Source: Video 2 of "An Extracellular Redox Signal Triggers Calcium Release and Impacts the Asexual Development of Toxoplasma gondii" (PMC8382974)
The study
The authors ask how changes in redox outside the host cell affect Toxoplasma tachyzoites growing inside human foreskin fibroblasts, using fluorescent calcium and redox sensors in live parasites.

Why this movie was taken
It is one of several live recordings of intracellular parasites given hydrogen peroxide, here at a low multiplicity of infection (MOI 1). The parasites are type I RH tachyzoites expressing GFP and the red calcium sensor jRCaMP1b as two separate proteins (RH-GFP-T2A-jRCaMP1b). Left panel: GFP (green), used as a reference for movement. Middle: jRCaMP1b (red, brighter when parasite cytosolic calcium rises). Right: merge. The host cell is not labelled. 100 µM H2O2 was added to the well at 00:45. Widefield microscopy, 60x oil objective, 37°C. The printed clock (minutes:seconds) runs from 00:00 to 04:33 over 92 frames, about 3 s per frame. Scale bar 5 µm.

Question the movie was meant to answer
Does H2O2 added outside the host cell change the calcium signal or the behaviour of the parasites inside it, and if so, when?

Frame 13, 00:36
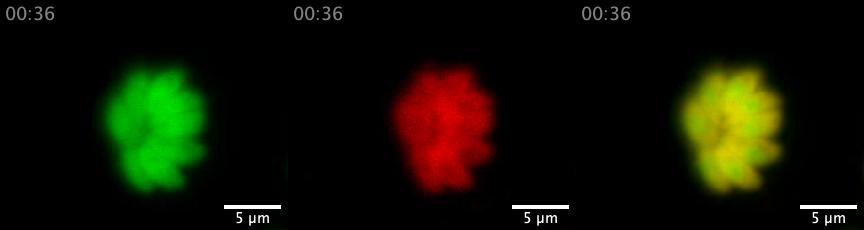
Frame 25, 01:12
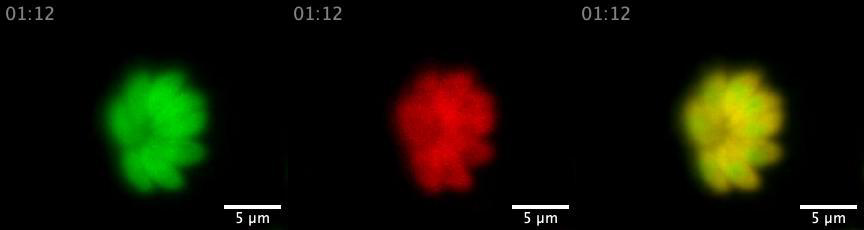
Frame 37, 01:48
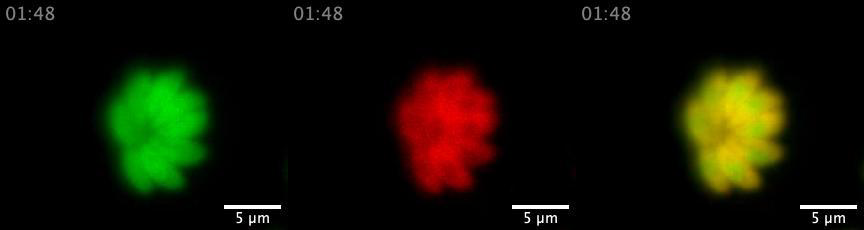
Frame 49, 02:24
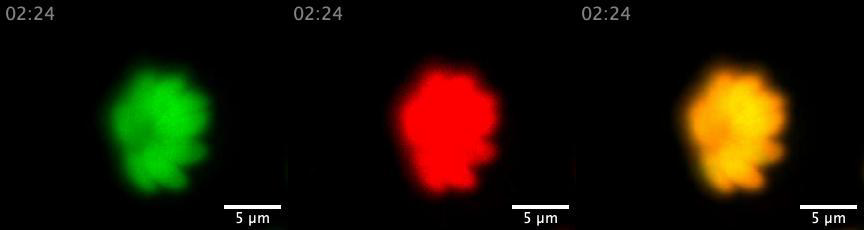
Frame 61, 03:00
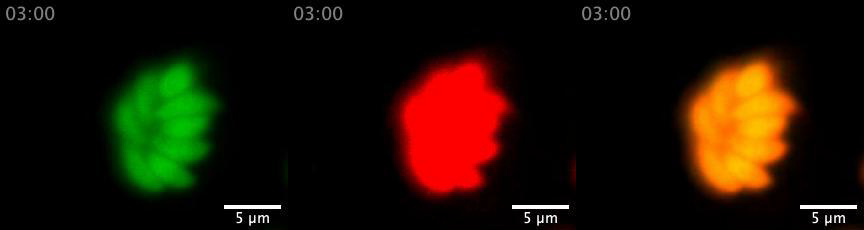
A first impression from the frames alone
Long silent lag, then a near-synchronous calcium rise in all readable sisters. Seen: peroxide at 00:45 leaves jRCaMP1b on its slow drift until about 02:09. It accelerates at 02:12 and fills much of the display by 02:24, with GFP almost unchanged, and the readable lobes rise within about 5 s of each other with no resolvable wave. Known: ionophore raises calcium within seconds, so a lag near 90 s points to a slow step. Inference: oxidation may have to exceed a threshold (exhausted host or parasite antioxidants, or build-up upstream of PKG) before calcium release feeds on itself. My summary notes that companion recordings gave very different delays (about 10 s at high MOI, no rise in nearly six minutes in another low-MOI vacuole), so the lag may reflect host buffering per infected cell. This movie has no untreated control, so spontaneous egress is not excluded.

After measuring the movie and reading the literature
Late calcium surge after peroxide, not truly silent
In one vacuole of Toxoplasma parasites given hydrogen peroxide, the calcium signal crept upward for about 85 seconds and then surged in every readable part of the rosette within about 2 to 5 seconds; the authors report this as the only low-infection escape they saw within ten minutes, so neither its timing nor its cause can be generalised.

Toxoplasma leaves its host cell after its own cytosolic calcium rises. Here peroxide was added outside an infected fibroblast at 0:45 and one rosette was followed until its parasites left. What could not be tested comes first: these files hold no vehicle movie, no combined redox and calcium recording, no inhibitor and no host label. The cause of the surge is therefore inferred, and the pattern repeated in 0 of 2 other movies.

The late surge itself is real, in 1 of 1 vacuole. Red climbs slowly until about 2:09, then its slope jumps more than tenfold while GFP stays level. The break falls 86 s after peroxide. All 8 sectors of the rosette cross +20% within 2-3 s, and +10% within 3-5 s. Imposed delays of 4-12 s were recovered, so a spread over about 5 s would probably have been seen, though light mixing between sectors was not modelled. Two sectors may lead at the foot of the rise, where focus also changes.

The lag is not silent. The ratio creeps upward throughout, but much of that began before peroxide and does not steepen at addition, so an early response is neither shown nor excluded.

The companions differ. Video 1 ramps to 1.29 and surges only with ionophore; the first reader's 'no rise' is incorrect. In the MOI 5 movie, 8 of 8 larger vacuoles gain 10% within 4-12 s. The paper's representative trace lags about 50 s. Delay varies, but MOI is confounded with field, mixing and baseline, so host buffering is untested.

The paper says this is the single egress seen at 100 uM in ten minutes, so the lag is a sample of one. Water traces were flat, which weakens chance egress without excluding it. Its redox traces, from other vacuoles, peak about 45-65 s after addition and then fall, though not to baseline. This surge comes later, which weakens a simple oxidation threshold. Against making this general, Fig 2A and Video 3 respond nearer to or before that peak.

My preferred reading, at 45%, is that calcium crept up and the known calcium-cyclic nucleotide-lipid feedback (PMC9624417) then fired the normal egress discharge. Zaprinast gives a similar calcium, permeabilisation and egress sequence (PMC4850295). What remains new is small: the time course of one vacuole. Redox and calcium recorded together across many vacuoles, with vehicle controls, would decide.

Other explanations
1. Antioxidant buffering overcome at a threshold (first reader), about 20%. For: alpha-tocopherol abolishes the peroxide response in 14 vacuoles; lags differ among vacuoles. Against: typical cytosolic oxidation has peaked before +86 s. MOI 5 responds faster, which cannot be read as buffering because MOI is not parasites per cell and fields differ in mixing, display and baseline. Threshold and host buffering: untested.
2. Spontaneous or handling-triggered egress, about 20%. For: one low-MOI egress in 10 min; red already drifting up before addition, no slope change at addition; example flow plots show 19.5% of events in the free-parasite gate in water against 25.6% at 100 uM. Against: water gave flat traces, representative of 15 vacuoles; the surge came 86 s after peroxide. The flow count is after 30 min and cell detachment, so it does not measure spontaneous egress in a 5-min movie.
3. Late arrival or uneven mixing of pipetted peroxide, about 12%. For: manual pipetting; Fig 2A also lags about 50 s. Against: Fig 3D oxidation starts soon after addition; Video 3 responds in 4-12 s.
4. Sensor artefact for the surge, about 3%. Against: GFP flat, ratio up over 60%; jRCaMP1b reported not to photoswitch (PMC4846379). The slow drift may be instrumental: all 3 movies begin with a rising ratio.

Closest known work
Nearest: PMC8382974 (source, opened): same movie, calcium rise and egress, and a plotted lag in another vacuole. Left as new: only the measured creep-then-break time course and sector spread of this one vacuole.
PMC9624417 (opened in part): same reporter design; calcium-cAMP-lipid feedback in egress; BIPPO gives a rapid and A23187 a 'more gradual' rise, times of 15 and 50 s chosen to match peak calcium. So a gradual rise is not unique to redox. No peroxide in the passages read.
PMC4850295 (opened in part): zaprinast, rapid GCaMP rise, second peak, vacuole permeabilisation, egress. Same sequence, different trigger.
PMC4534117 (opened in part): nitric oxide donor gives calcium-dependent egress from HFF, filmed 15-18 min after donor; no calcium imaging in the passages read.
PMC4846379 (opened in part): jRCaMP1b does not photoswitch.
PMC13170237 (opened in part): ER PDI, redox and calcium; no exogenous-peroxide egress in the passages read.
PMC5375643, PMC5477499 (search abstracts only): sisters are connected, a candidate for synchrony.

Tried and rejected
Duplicate frames, movement and focus as causes of the surge: rejected. Extrapolating the pre-addition drift as a saturating exponential gives excess signal from 48-54 s, but that rests on 16 frames and a forced plateau; a broken-line fit up to 117 s puts a weak break at 80-95 s on the clock instead (1.08 to 1.44 %/10 s). The two disagree, so I claim no immediate peroxide effect. The first reader's 'no rise in nearly six minutes' for Video 1 is wrong: ratio 1.29, although it was drifting before addition (0.6 %/10 s before, 1.35 after). 'About 10 s at high MOI' is roughly right (4-12 s to +10%), but 3 of 8 Video 3 vacuoles had already risen 7-17% between 0:08 and 0:28, so those lags may be too short. Jumps at 54 s and 118 s shared by vacuoles in Video 3 were treated as frame artefacts. Host buffering could not be tested: host cells unlabelled.

